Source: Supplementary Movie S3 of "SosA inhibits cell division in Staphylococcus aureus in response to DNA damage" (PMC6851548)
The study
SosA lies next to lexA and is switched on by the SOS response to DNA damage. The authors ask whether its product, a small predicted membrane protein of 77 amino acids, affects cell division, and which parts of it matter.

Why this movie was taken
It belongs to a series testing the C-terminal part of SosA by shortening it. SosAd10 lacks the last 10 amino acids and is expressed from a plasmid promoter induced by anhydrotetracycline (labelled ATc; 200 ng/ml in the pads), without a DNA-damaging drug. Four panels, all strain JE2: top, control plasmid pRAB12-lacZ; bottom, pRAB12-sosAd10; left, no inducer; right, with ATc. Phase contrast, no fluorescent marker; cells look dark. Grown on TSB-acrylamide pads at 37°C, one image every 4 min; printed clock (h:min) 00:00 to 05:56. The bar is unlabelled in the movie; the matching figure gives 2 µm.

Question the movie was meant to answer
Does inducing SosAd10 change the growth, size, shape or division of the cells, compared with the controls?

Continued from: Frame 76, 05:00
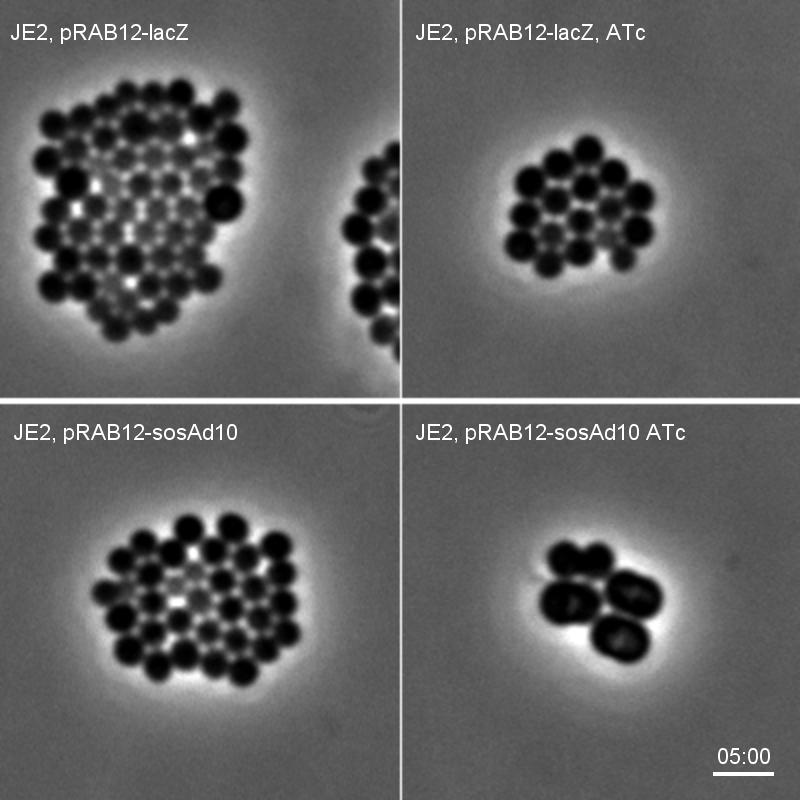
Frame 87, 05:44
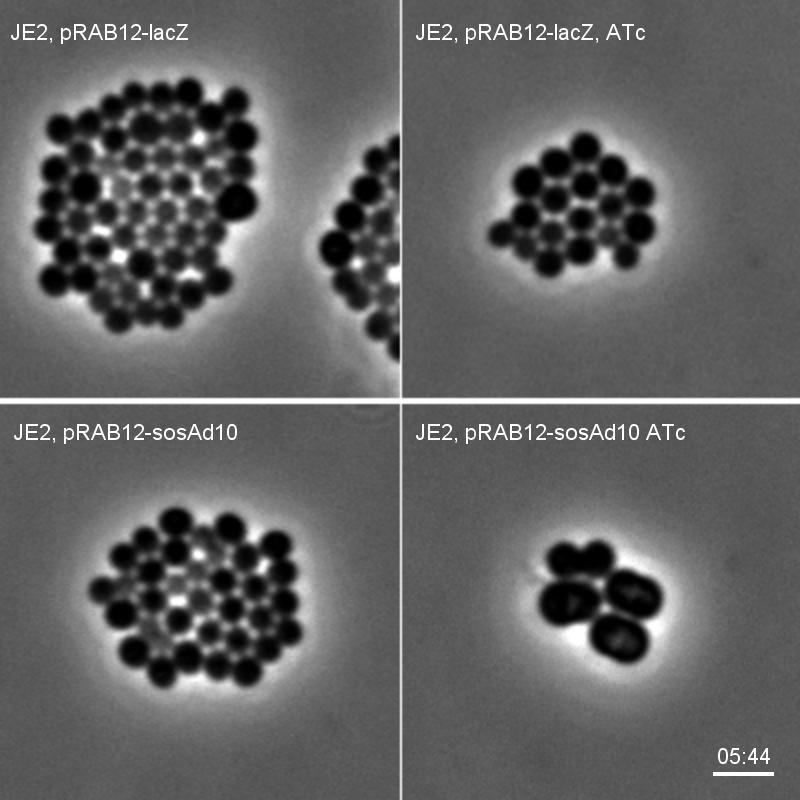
The SosAd10-expressing cells remain blocked and now seem almost static. The three single ovals stay about 2 µm long, intact and unsplit at least 328 minutes after their last division, but they are slowly changing shape. One is now visibly bent, with a shallow midcell dent on its free side that has roughly doubled in depth since 04:16, and another is slightly waisted; neither has the deep cleft that marked the earlier split. The joined cocci from that split neither divide nor measurably enlarge. Retained dark bodies and continuous outlines argue against lysis, but phase contrast cannot tell whether the cells are still metabolically active.

The controls still finish scattered divisions, although they barely grow. One lacZ cell on ATc splits by 05:12 (17 to 18), two uninduced sosAd10 cells appear to become pale newborn pairs by 05:44 (33 to about 35), and a few uninduced lacZ cells divide in the lower part of their cluster between 05:28 and 05:44. Some of these cells had probably built cross-walls earlier. A large, undivided lacZ cell at the cluster edge reaches about 1.3–1.4 µm and turns slightly oval, so occasional delay occurs without SosAd10. What distinguishes the induced cells is the much larger size and the near-complete failure to separate.

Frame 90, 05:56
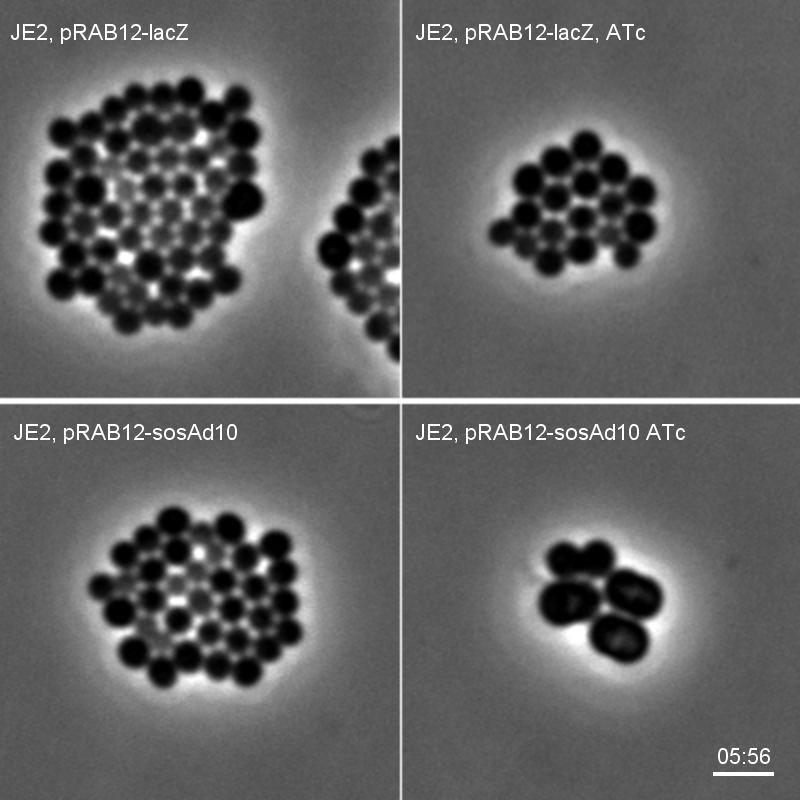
The SosAd10-expressing cells end the movie with division still blocked. The three single ovals remain intact and about 2 µm long, at least one of them shallowly dented at midcell, and unsplit for at least 340 minutes; the joined pair stays a pair. The controls are also nearly still in these 12 minutes: I see no clear new split, and the large lacZ cell at its cluster's edge remains undivided. The final stillness is therefore not specific to SosAd10.

Over the whole movie, two induced founders yield only five cells, against 18 for lacZ on ATc and about 35 for uninduced sosAd10. SosAd10 thus most plausibly hinders division while allowing early envelope growth, so the last ten residues are not needed for inhibition. In the companion movie of full-length SosA, shown beside the same lacZ controls, an induced pair reaches twelve cells of at most about 1.45 µm, so the truncated protein looks the stronger inhibitor, on one pair each. The elongated shape and the one late split across the long axis favour a block after midcell is chosen, probably in septum completion or splitting, but only wall or FtsZ labelling could confirm that.

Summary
*Staphylococcus aureus* divides by building a cross-wall at midcell, then splitting the outer wall so that two cocci snap apart. Induced SosAd10 uncouples this cycle from growth. Each panel starts with two normal cocci. The SosAd10 pair still divides to four by 00:16, probably using septa begun before much protein had accumulated. Those four cells then miss successive rounds while their envelopes keep expanding, from about 1.05 µm to smooth ovals of up to 1.75 µm by 02:48 and nearly 2 µm by 04:16, with growth fading after 02:48. One lengthens and splits at 04:16; the other three stay intact and single to 05:56, with only shallow dents near midcell.

Uninduced sosAd10 cells reach 16 by 01:48 and about 35 by the end, and uninduced lacZ cells exceed 50. The lacZ cells on ATc start late, grow and cycle more slowly, but reach 18 without swelling. Divisions become scarce in these controls too, in lacZ on ATc and uninduced sosAd10 from about 03:15, so late stillness is not specific to SosAd10. Its cause is unknown.

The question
Yes. Inducing SosAd10 nearly stops cell separation, enlarges the cells and makes them oval, while early growth continues. The frames from 01:48 to 02:48 show this best: four undivided, enlarging cells against controls that keep multiplying. Frames 04:16 and 05:56 show that the block lasts, with one exception. Both ATc panels grow more slowly than the uninduced ones in the first hour (volume doubling in about 60–75 against 42–50 minutes), so inducer or pad may explain some early delay. Because lacZ on ATc and uninduced sosAd10 both divide, neither inducer nor plasmid alone explains the block.

The answer is clear for the visible phenotype, but partial overall. Each condition has one founding pair, and phase contrast cannot show whether septa start, close or fail to split. Full-length SosA is in a companion movie with the same lacZ controls: its induced pair reaches twelve cells, none above about 1.45 µm, so losing ten residues appears to strengthen the effect.

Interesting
1. The blocked cells seem to remember their division plane. All four elongate roughly perpendicular to the line joining sisters, the 04:16 split falls across that long axis, and the survivors' faint dents lie near midcell. SosAd10 may therefore act after plane selection. I am moderately confident in the geometry, less in the dents, which are close to the resolution limit, and in the mechanism. FtsZ fusions and pulsed fluorescent D-amino acids would show whether rings and septa form.

2. The cell that escaped was the smallest of the four from 01:48 until it split, and it lengthened in its last 20 minutes while its neighbours barely grew. In other work, *S. aureus* enlarges fastest after its septum is complete (PMC4557339), so this cell may have finished a septum late, perhaps because it made less SosAd10. With one cell, this is a guess. A fluorescent reporter for induction level, followed over many cells, with inducer washout, could test it.

3. Some uninduced lacZ cells at the cluster edge become large and dark, and one remains undivided at 05:56. Spontaneous DNA damage might have induced their own chromosomal sosA, or they may simply be slow dividers. The cells are clear, the cause speculative. An SOS reporter in wild-type and sosA-deletion strains would test it.

